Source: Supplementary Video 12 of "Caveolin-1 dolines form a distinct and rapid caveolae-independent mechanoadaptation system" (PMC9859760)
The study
The authors ask what caveolin-1 (Cav1) does at the plasma membrane with and without PTRF (cavin-1), the partner protein that is also needed to build caveolae, small membrane pits. They use mouse embryonic fibroblasts (MEFs) lacking PTRF and put back Cav1, PTRF or both, then examine membrane organisation and response to mechanical force.

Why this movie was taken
It is part of a live-imaging test of how Cav1 clusters form from scratch. PTRF-knockout MEFs were co-electroporated with Cav1-GFP and a PTRF vector; this is the control condition, and a companion movie uses Cav1-GFP with an empty vector. No drug is mentioned for this movie. Green is Cav1-GFP. Imaging is TIRF with a 100x objective and 488 nm excitation, showing only about the 110 nm nearest the coverslip. Single panel, no printed clock or scale bar. The methods give 840 ms per frame at acquisition; the file appears to show each image about twice.

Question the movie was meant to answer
How do Cav1-GFP spots at the cell surface behave over time, in brightness, size, number and position, when PTRF is also present?

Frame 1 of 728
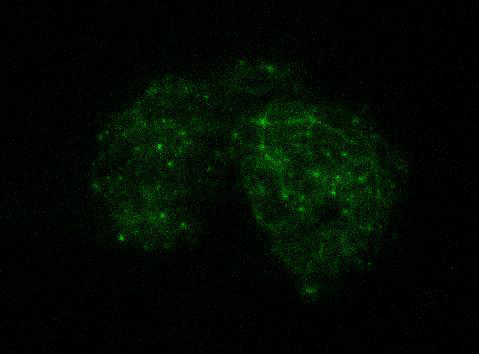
These are fibroblasts lacking PTRF that have been given Cav1-GFP and PTRF together, so their adherent membrane should be able to rebuild caveolae. In other work, Cav1 inserts into the inner membrane leaflet and oligomerises into discs of about eleven molecules, which travel through the Golgi to the surface. There PTRF and other cavins help gather many discs into a pit 60–80 nm wide, which can flatten when membrane tension rises. Without PTRF, Cav1 still reaches the surface but stays in smaller, flatter assemblies. The experiment asks how clusters appear, grow, move and last when PTRF is available.

Cav1 is already in two states here: a faint, spread-out pool across two broad adherent areas, either neighbouring cells or lobes of one cell, and several dozen discrete spots of unequal brightness. The weak signal probably reflects early expression, with few spots yet holding much Cav1. Brighter spots may be caveolae, caveola clusters or Cav1 carriers just under the membrane; all are too small to tell apart here, and PTRF is unlabelled. In one area Cav1 also lines thin, angular tracks, perhaps membrane folds or cell borders. A single frame cannot show which spots are anchored and which are passing through.

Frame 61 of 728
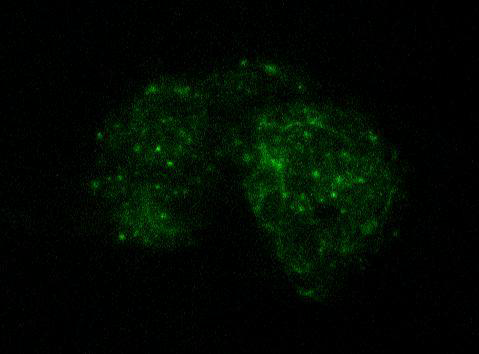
Cav1 behaves as two populations over this interval, roughly 25 s if each image is shown twice: spots that hold their place and a linear network that rearranges. In both adherent areas many of the brighter spots, including several in the middle of the right-hand area, can be followed at nearly the same positions. Most flicker without steady growth, but the outermost of three bright neighbours in the left-hand area (the left-hand trio) brightens steadily by about three-quarters, more than its two companions, as expected if Cav1 discs were being added there. The persistence fits caveolae or caveola clusters anchored at the membrane, as known from other cells with cavins, though docked carriers would look similar.

The tracks, by contrast, shift within seconds. The straight segment near the upper edge breaks up and reappears as a curved strand, while the diagonal one thickens and stays bright. This makes my earlier suggestion of a cell border unlikely; tubular carriers or endosomes, or ER holding newly made Cav1, now seem more plausible, with membrane folds still possible. A few spots along the outer margins become clearer, but there is no convincing overall rise in spot number yet.

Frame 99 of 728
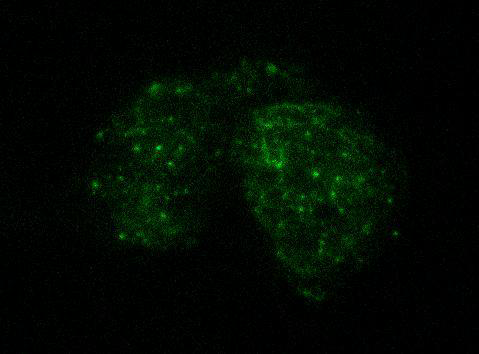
The Cav1 spots remain anchored while the Cav1-bearing network keeps remodelling around them, over roughly 16 s if images are doubled. The bright central spot in the right-hand area and several in the left-hand area hold their places, so neither the cell nor its adherent membrane is shifting. Most fluctuate without a sustained rise. The clearest exception is a faint spot just beyond the outer margin of the right-hand area, which nearly doubles in brightness within about 10 s without moving and holds to the end of the interval. This favours assemblies held at the membrane, probably caveolae if PTRF is expressed, over freely diffusing Cav1, with Cav1 gain so far confined to single sites.

In the right-hand area, the thick diagonal patch opens into a V-shaped or looped strand, the branch below it fades, and an arc along the outer margin disappears within seconds. Strands near the upper edge rearrange into a flatter line. Linked strands that reshape this quickly resemble ER tubules carrying newly made Cav1 more than membrane folds, though tubular endosomes remain possible. Tubules moving in and out of the thin TIRF layer could explain part of the fading.

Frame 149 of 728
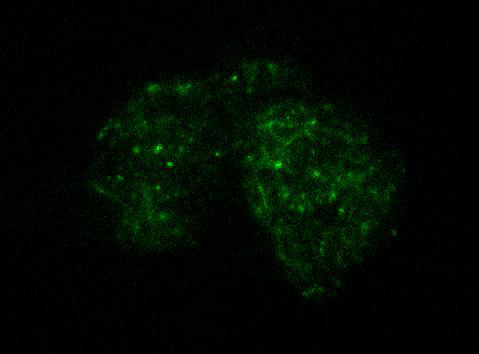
Cav1 now gains its first convincing candidates for new clusters, over about 21 s if images are doubled. In the thin region bridging the two adherent areas, a barely detectable spot becomes distinct within roughly 10 s, then holds its place. A second brightens where the V-shaped strand came to a point, and stays as that strand dissolves. Local accumulation of Cav1 discs would explain both, as would a preassembled carrier docking or moving closer to the coverslip.

Loss happens too: the long-lived central spot dims in place, and a spot at the lower outer margin of the left-hand area fades. The anchored population therefore gains and loses Cav1 signal without clear net growth, though small axial shifts in TIRF could contribute.

In the right-hand area, the network forms polygons with branching junctions, and a straight strand emerges along the inner margin. This geometry strengthens the ER interpretation, but needs an ER marker to confirm it.

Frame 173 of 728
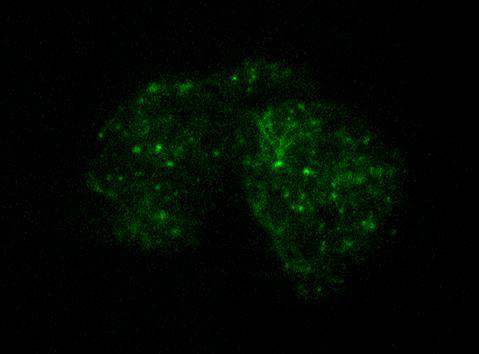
The Cav1-bearing network now seems to pivot on a fixed point at the membrane, over about 10 s if images are doubled. The spot that appeared at the V's tip keeps its place while the strand rooted there sweeps from a broad arc into a short, upright stalk, then a branching fan. A tubule tethered at this junction, perhaps an ER–plasma membrane contact or a tubular endosome, would explain this. My earlier reading of that spot as a new cluster left behind by a dissolving strand is therefore weaker.

Anchoring is also not permanent. The central spot in the right-hand area brightens, elongates, then lies about one spot-width nearer the junction within roughly 3–4 s. It may have slipped its tether and moved, or one assembly may have faded as a neighbour brightened.

Toward the lower outer margin, a spot becomes distinct and persists for about 5 s, a candidate new assembly. The bridge spot remains in place but is dimmer, so Cav1 turnover still gives no clear net gain.

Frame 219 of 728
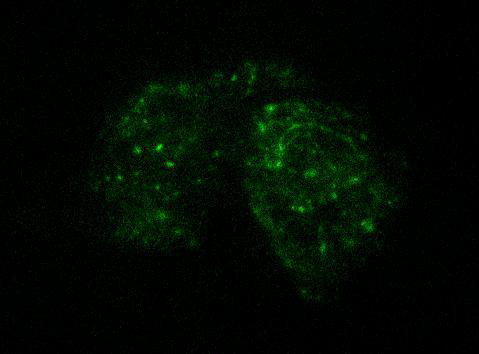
The Cav1-bearing network builds a long arch from its fixed junction over roughly 19 s if images are doubled. The branching fan first narrows to one slanting strand. A separate arc then appears near the upper edge and strengthens toward the outer margin, and by the end it curves continuously down to the junction. Tubule extension and fusion, as known for ER, would explain this, though parts may simply have entered the TIRF layer. The junction itself keeps its place while dimming late, so it looks more like a tether or branch point than a growing caveolar cluster.

Elsewhere, Cav1 turnover is local. Near the lower end of the right-hand area, a faint streak sharpens into a spot within about 6 s and persists. A broad patch at the lower outer margin roughly doubles in brightness over about 15 s, so it is probably several assemblies gaining Cav1 together. A small spot between this patch and the group below the central spot fades over the same time. The central spot broadens and dims near its new position, perhaps as several assemblies separate. The left-hand trio stays anchored, and there is still no clear net gain.

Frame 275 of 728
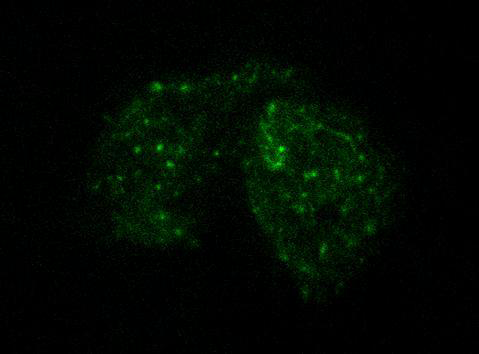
The Cav1 network keeps its arch for most of this interval, roughly 23 s if images are doubled, then loses its inner half while the outer segment stays. Meanwhile beaded signal between the upper inner spot and the old junction becomes a more continuous chain. The junction itself resolves into a small U-shaped group with two bright points, so it is probably several linked elements rather than one tether. Tubule breakage and reconnection would explain this, as would parts moving out of the TIRF layer. An arc along the outer margin also comes and goes within about 10 s.

Among the spots, the cell loses an assembly it had kept since the start: below and outward of the central pair, a bright spot vanishes within about 6 s. Nearby, a spot returns within about 8 s at the very site where one faded in the previous interval, so the same place on the membrane can probably hold Cav1 again. The broadened central spot resolves into two neighbours that stay paired for over 15 s, supporting separation into distinct anchored assemblies. Two spots at the upper edge of the left-hand area sharpen late. The left-hand trio holds, so turnover stays local around a stable population.

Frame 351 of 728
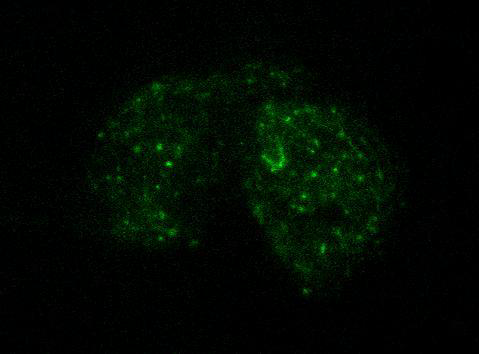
Cav1 builds its clearest new assembly so far while the network withdraws, over about 32 s if images are doubled. Just outward of the central pair, a short faint strand condenses into a compact spot that roughly triples in brightness within about 13 s. It then keeps its place and most of its brightness to the end. The neighbouring pair does not brighten with it, so a shift toward the coverslip is unlikely; Cav1 discs gathering at one site would explain it, as would a short tubular carrier docking and compacting. Spots in the outer half of the right-hand area rise from about six to about eleven, the first local net gain.

Loss continues one by one. The bridge spot holds for roughly half the interval, then fades and is gone by the end. The central pair becomes a single spot where the right-hand member stood, so one assembly probably lost Cav1, though fusion is possible. Near the top of the right-hand area faint spots strengthen over tens of seconds without moving, and a small spot sharpens at the lower tip. The left-hand trio persists.

The remaining arch thins to a trace, while the U-shaped group straightens into a stalk and then bends into a hook. This fits a flexible tubule better than a caveolar cluster, though movement through the TIRF layer could contribute.

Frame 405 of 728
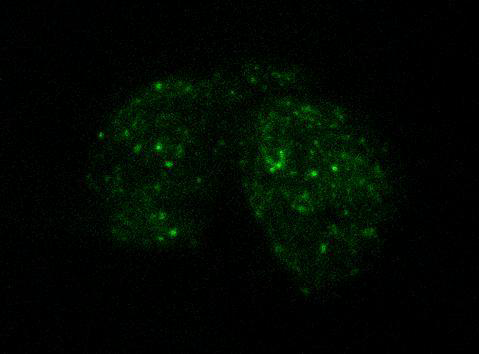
The new Cav1 assembly beside the central spot proves durable, over about 23 s if images are doubled. It dips briefly, recovers within about 8 s and stays bright at the same place, while the central spot also persists. A second gain appears in the lower part of the left-hand area, where a spot already in place brightens by about half over roughly 20 s. Both sites hold still while they gain, as expected if Cav1 discs are added to anchored clusters, and their neighbours do not brighten together, which argues against the membrane simply settling closer to the coverslip.

Other assemblies lose Cav1. A spot near the upper outer margin disappears within about 8 s, and another near the outer margin fades late. Of the spots near the top of the right-hand area that had strengthened earlier, one holds its brightness while its neighbour weakens slowly, so local gain there is only partly kept. The left-hand trio persists.

The hook stays rooted while its arms shorten and its base becomes beaded. A loop forms briefly near the upper edge, then breaks up, so the network had not fully withdrawn.

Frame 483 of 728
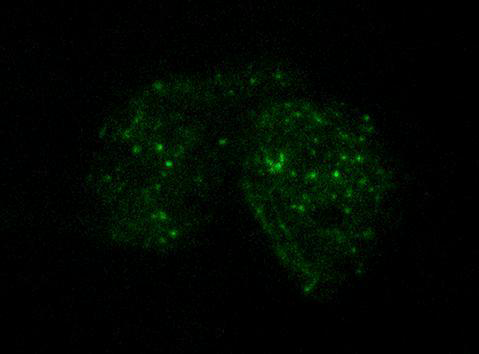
Cav1 assemblies become numerous again in the outer half of the right-hand area, over about 33 s if images are doubled. After a dip early in the interval, spots there rise from about seven to about twelve, roughly regaining an earlier level. Two neighbours show different courses: one nearly doubles steadily across the interval without moving, while the other reappears near a site that had faded and brightens about fourfold in the last 15 s. Another emerges near the upper outer margin, and the small spot between the hook and the central spot strengthens by about half. Cav1 discs gathering into anchored clusters, with PTRF's help if it is expressed, would explain this. Several carriers docking, or this part of the membrane settling closer to the coverslip, could do the same.

Loss continues: the bright spot near the lower end lasts most of the interval, then vanishes within about 6 s. In the gap between the two areas a spot brightens, but two to three spot-widths from the one lost there earlier, so it is a separate arrival.

The hook stays rooted while an arc above it forms and dissolves. Late on, strands line the inner margin down to the tip, so Cav1-bearing tubules are probably extending there, or entering the TIRF layer.

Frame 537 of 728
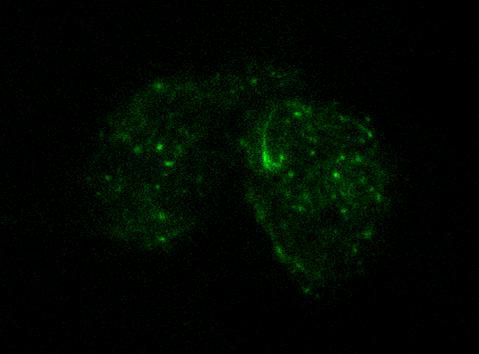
The cell abruptly loses one long-lived Cav1 assembly while a Cav1-bearing tubule grows out of the hook, over about 23 s if images are doubled. The central spot holds nearly constant until mid-interval, then stretches toward the upper outer side and fades within about 5 s, though its outer neighbour stays bright. Stretching before loss suits an assembly pulled away as a mobile carrier, or spreading along the membrane, better than discs leaking away from a fixed cluster; internalisation cannot be seen directly.

The spot in the gap between the two areas behaves similarly: it dims, moves toward the upper margin as an elongated body, and vanishes within several seconds, as a mobile carrier would. In the lower left-hand area, the spot that had recently gained Cav1 loses more than half its signal over about 20 s. The newer pair in the outer half and the left-hand trio persist, so the local gain partly holds without expanding.

From the hook's inner arm, a faint strand strengthens, curves and ends as a bright arc toward the upper edge. Tubule extension from the rooted base, or movement into the TIRF layer, would explain it. Strands along the inner margin persist but become beaded.

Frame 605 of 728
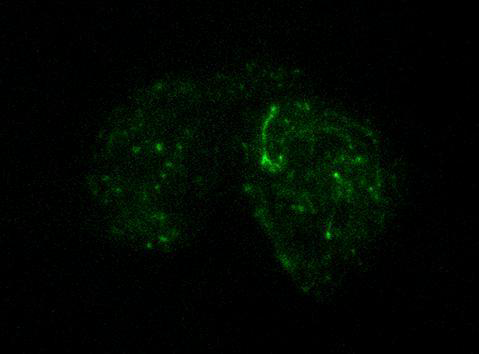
The cell delivers or assembles a bright new Cav1 structure in the lower part of the right-hand area, over about 29 s if images are doubled. It begins as a diffuse patch, sharpens within about 5 s, then shifts slightly toward the cell centre, trailing a thin strand on that side. This motion and tail suit a tubular carrier arriving or a tubule tip touching the membrane better than caveolar discs adding one by one, though fusion itself is not visible.

The local gain in the outer half is partly undone: the inner member of the newer pair dims, and two spots below and nearer the outer margin disappear. The outer neighbour of the vanished central spot stays bright and fixed, so it is among the more durable assemblies. The left-hand trio also stays in place, though its lowest member weakens.

The hook's U-shaped base stays put while its arm fades, a broad arch forms above it, and a bright stalk with a knobbed tip replaces that arch. Tubule retraction or re-entry into the TIRF layer would explain this.

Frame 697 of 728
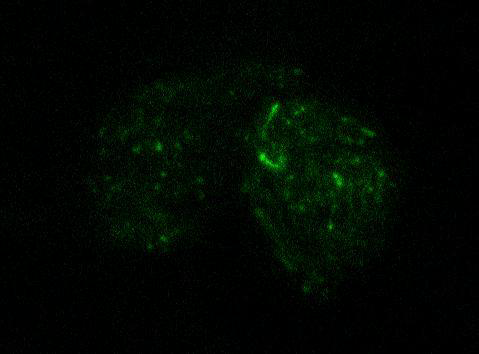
The Cav1 assembly I had ranked among the most durable now seems to be partly tubular, over about 39 s if images are doubled. Within the first 6–7 s it extends a curved strand toward the bright structure below it, and a thin strand nearly joins the two, although a faint gap remains. Almost at once the lower structure jumps about two spot-widths toward the upper one, then becomes a compact spot that stays fixed with steady brightness. The link fades, while the upper assembly stays elongated and holds more Cav1 signal than before. A tubule stretching between two tethered points, then breaking or leaving the TIRF layer, would explain this. My reading of the upper spot as a simple growing caveolar cluster is therefore weaker.

The hook's U-shaped base stays rooted while a second arm appears and withdraws; its stalk dims, recovers, then separates from the base. Near the upper outer margin, a strand strengthens, then shortens to a rod.

In the left-hand area, the lowest member of the trio, bright since the start, completes its loss: it falls by half within about 10 s and does not recover, and a long-lived spot below it goes too. The upper two hold, so these are separate losses of Cav1 rather than bleaching alone.

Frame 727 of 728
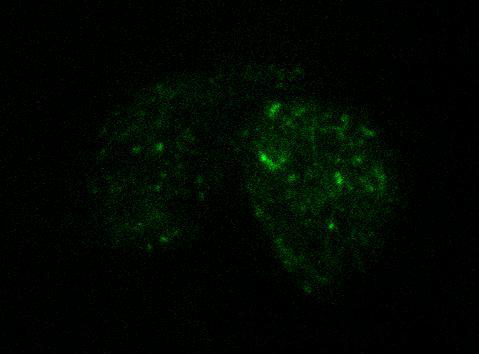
The Cav1-bearing network ends the movie by retracting into compact, anchored remnants, over about 13 s if images are doubled. The stalk above the hook shortens within a few seconds from a long strand to a stub at its outer end, while the U-shaped base stays rooted. The lower spot briefly puts up a thin tail toward the elongated assembly above, then becomes compact again. This renewed extension fits a tubule probing between tethered points, though movement in and out of the TIRF layer could look the same.

Just outside the U-shaped base, a small spot that has kept this place for much of the movie becomes clearer again, so it is a persisting assembly recovering Cav1 signal rather than a new one. In the left-hand area the upper two of the trio hold, while the third site stays nearly empty.

Over the whole movie, then, a few durable Cav1 assemblies, probably caveolae or their clusters if PTRF is expressed, coexist with short-lived spots and a mobile network. Single sites gain Cav1, but losses match or exceed them, so there is no net accumulation. Whether PTRF causes that stability needs the empty-vector comparison.

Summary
The PTRF-knockout fibroblast, given Cav1-GFP and PTRF, holds Cav1 in fixed surface spots, short-lived spots and a mobile strand network. Times assume doubled images, about 5 min in all. In other work, Cav1 oligomerises on its way through the Golgi to the surface [PMC10394380], where cavins help gather it into caveolae.

From 0 to 60 s, strands rearranged into branching polygons while many spots stayed put. New spots appeared from about 40–60 s. Around 115–128 s a short strand condensed into a bright spot that stayed for over two minutes, the clearest new assembly. By 150 s the network had largely withdrawn to a rooted U-shaped hook. The central spot stretched and vanished at about 220 s, as a tubule grew from the hook. From 240 s a bright structure arrived below, and a strand nearly joined it to that newer assembly. By 305 s only compact remnants of the network were left.

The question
Position: most spots are held in place. Outside the hook, about 61% still lay at the same site after 25 s, 34% after 100 s and 20% after 200 s (chance about 3%). In the one empty-vector cell filmed, the figures were 35%, 11% and 5%.

Brightness: no uniform trend. Of 17 starting spots still tracked at 90 s, six had gained over 20% and eight had lost over 20%. The upper two of the left-hand trio roughly doubled or rose by half, then declined slowly.

Size: most spots stayed near the resolution limit, and larger late structures were elongated. In the empty-vector cell, by contrast, a strand network condensed into a few large bodies, and its brightest compact spot nearly doubled.

Number: spots came and went singly. The outer right-hand area gained some (about 6 to 11 by 145 s, with dips), but bright spots elsewhere declined, especially late.

So PTRF goes with small, fixed, non-growing clusters. This rests on one cell per condition, and PTRF itself is unlabelled.

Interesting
First, the U-shaped base stayed rooted while its arms repeatedly extended and withdrew (frames 351, 537, 727). It could be an ER–plasma membrane contact or a tethered tubular endosome. The empty-vector cell also has Cav1 strands, so they do not require PTRF. I am confident of the rooting, not the identity. ER, endosome and contact-site markers, plus nocodazole, would test this.

Second, one assembly was born from a short strand (frames 271–301) and later extended a strand toward another structure (frames 605–621), while the central spot stretched before leaving (frames 521–527). Some apparent caveolae may therefore be tubule ends or docked carriers that exchange Cav1. In other work, overexpressed Cav1-GFP includes many mobile structures that may not be caveolae [PMC7939723]. My confidence is moderate. Two-colour imaging with PTRF and correlative electron microscopy would help.

Third, the left-hand area fell to about half its starting signal, the right-hand area to about two-thirds. Bleaching alone should affect both similarly, so local Cav1 loss or lifting from the coverslip is likely. The lowest of the left-hand trio vanished while its neighbours stayed, which favours local loss at that site. A membrane dye with alternating TIRF and widefield imaging would separate these.

